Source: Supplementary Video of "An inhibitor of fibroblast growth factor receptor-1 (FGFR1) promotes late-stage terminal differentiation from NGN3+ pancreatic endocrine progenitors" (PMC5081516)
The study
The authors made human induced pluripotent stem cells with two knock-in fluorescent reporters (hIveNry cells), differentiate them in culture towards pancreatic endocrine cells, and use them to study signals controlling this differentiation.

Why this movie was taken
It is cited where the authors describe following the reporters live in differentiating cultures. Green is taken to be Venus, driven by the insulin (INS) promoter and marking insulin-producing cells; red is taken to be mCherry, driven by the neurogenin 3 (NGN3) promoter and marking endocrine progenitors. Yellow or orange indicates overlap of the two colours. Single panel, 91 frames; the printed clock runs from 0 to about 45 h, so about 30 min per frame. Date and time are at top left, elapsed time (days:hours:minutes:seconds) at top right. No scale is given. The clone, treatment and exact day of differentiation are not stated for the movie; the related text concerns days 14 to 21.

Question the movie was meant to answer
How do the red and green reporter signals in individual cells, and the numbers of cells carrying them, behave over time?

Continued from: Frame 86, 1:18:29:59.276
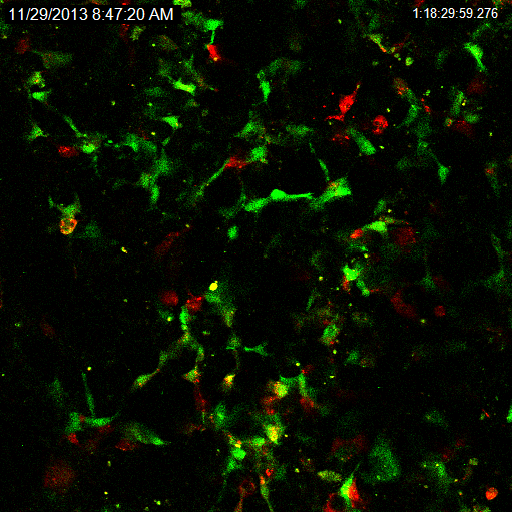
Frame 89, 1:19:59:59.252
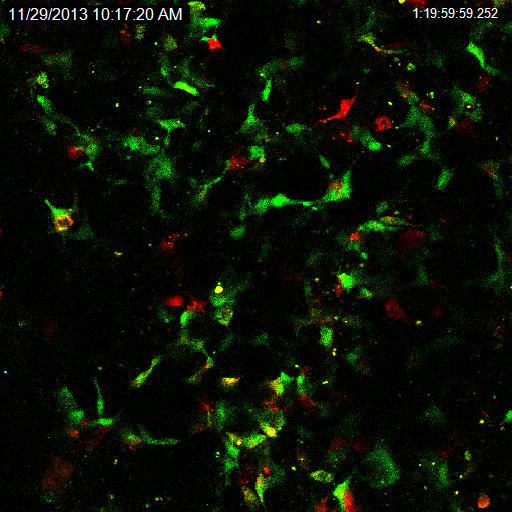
The endocrine cells are still swapping contacts, joining in one place while separating in another, without switching reporters. The curved central Venus cell thins its right-hand process, which bends down to meet its Venus neighbour's lower edge and appears joined by 43.5 hours. The neighbour also sends a fine process upward. This shows touching or close apposition, not shared cytoplasm.

In the lower cluster, the two-reporter wedge loses its thread and flattens sideways. To its left, the formerly compact cell's two-reporter part pulls away from the mCherry body below it, so these were two neighbours. Farther left, another two-reporter cell stays linked to the Venus network above until the last half hour, then parts as a free spindle. Its signals and the wedge's persist, so their separation involves remodelling rather than a visible identity change.

The top progenitor re-extends a thin lower process while its body stays nearly in place, probably probing again after its retraction. It remains mCherry-only at 44 hours. Its rounded neighbour still shows mCherry around a dark centre, perhaps a vacuole or a nucleus excluding mCherry, as it has for hours; this alone does not show death.

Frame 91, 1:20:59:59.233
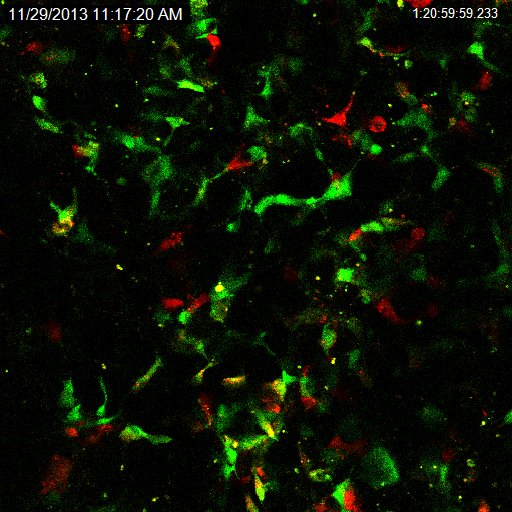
The endocrine cells are still probing and regrouping as the movie ends. An upper Venus cell lengthens a thin process within half an hour until it reaches the curved cell's right-hand Venus neighbour. The mCherry mixed into that neighbour separates into a small body at its upper edge, so it was probably an overlapping cell rather than co-expression. The curved cell spreads into a thick arch, then bulges again, keeping its apparent contact.

The top progenitor's body moves down as its lower process shortens and its opposite end stretches, again consistent with probing before the body follows. Its rounded neighbour stays intact and gives no sign of death. In the lower cluster, the two-reporter wedge flattens further, keeping both signals.

Across 45 hours, no cell goes all the way from mCherry-only to Venus-only, but two move partway. The bottom-edge cell went from mCherry-rich to Venus-weighted by 24 h, and the left-edge cell, almost Venus-free at first, has carried both since about 25 h. Overlap is not excluded in either. The top progenitor stays mCherry-only, by slow maturation, another endocrine fate or long-lived mCherry. From its low point at 2 to 4 h, Venus across the culture roughly doubles while mCherry rises by about two thirds, so the balance shifts toward the INS reporter. Focal drift still prevents reliable counts.

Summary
In these differentiating human iPSC cultures, NGN3 normally pushes a progenitor toward endocrine fate and then falls as hormone genes such as insulin come on. mCherry reports NGN3 promoter activity and Venus reports INS promoter activity, but both proteins can outlast their promoters. Venus-only, mCherry-only and mixed-signal cells were already present at 0 h, so the culture was asynchronous. Over 45 h the cells mainly crawled, reshaped and exchanged contacts. Several cells in the lower cluster carried both reporters through repeated shape changes from about 13 h, so they are probably genuine intermediates. Many other mixed signals separated into two touching cells. Two cells shifted partway from mCherry toward Venus. The top mCherry cell shed or thinned a long process by 21 h, began drawing back toward its tail from about 32 h, slid tail-first by 36.5 h and was still mCherry-only at 45 h. Venus cells built a temporary network in the lower cluster by 41 h; some links broke by 42.5 h while others formed beside them. Reporters often dimmed or brightened together from focal drift, on top of a slow rise in which Venus gained more than mCherry.

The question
The movie answers this partly. Most cells kept their reporter combination while they could be followed. The top cell stayed mCherry-only (0:00:30 to 1:21:00), and probable double-positive cells kept both signals (0:18:00 to 1:21:00). No cell went all the way from mCherry-only to Venus-only. The best candidate, at the bottom edge, went from a Venus-to-mCherry ratio of about 0.4 (0:12:30) to 1 (0:15:00) and 1.5 (1:00:00), in the expected order. The fast first step and later uneven signals leave a Venus neighbour possible. The second, at the left, was almost Venus-free until about 0:08:00, had a ratio mostly of 0.1 to 0.4 at 0:18:00 to 1:00:30, and then mostly 0.5 to 1 from 1:01:00 to 1:21:00 with mCherry retained. Venus neighbours touched it repeatedly, so it is a probable rather than proven transition to double-positive. From the low point at 0:02:00 to 0:04:00 to the end, culture-wide Venus roughly doubled, mCherry rose by about two thirds, and their ratio went from about 1.5 to 2.05, while debris brightness stayed steady. This fits growing INS reporter content. A single slice through a thick culture cannot separate it from other cells entering the plane, so true cell numbers remain unknown, as in the dimmer view at 0:20:00.

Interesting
First, the top progenitor reversed: its body drew back from about 32 h, its trailing tail led from about 36 h, and later its processes extended before the body followed. It may be a probing cell without fixed polarity. The reversal is fairly certain, its cause is not. Imaging actin and the centrosome, with ROCK or Rac inhibition, would test this; blocking Rac1 in mouse beta cells impairs their migration away from ducts (PMC2628879).

Second, insulin-reporter and double-positive cells stayed motile and formed contacts lasting only hours. In zebrafish, endocrine cells extend exploratory protrusions that precede clustering, and blocking these disrupts islet assembly (PMC5818004), so these cells may be sampling neighbours. I am confident of the motility, less so that the contacts are functional. Z-stacks with a membrane dye, E-cadherin staining or blocking, and calcium imaging would help.

Third, I saw no convincing division of a labelled cell in 45 h; one suspected case at 26.5 h was two cells already touching. This fits mouse pancreas, where about 97% of Neurog3-reporter cells are in G1/G0 (PMC4364879). Confidence is low, because few cells stayed in plane. EdU labelling or a FUCCI reporter would test it.

Fourth, a round, bright Venus body at the lower left hardly moved for 36 h, then slid onto an mCherry cell and vanished by 40 h. It may be a dead cell taken up or broken down, but leaving the plane is possible. A death dye with z-stacks would tell.

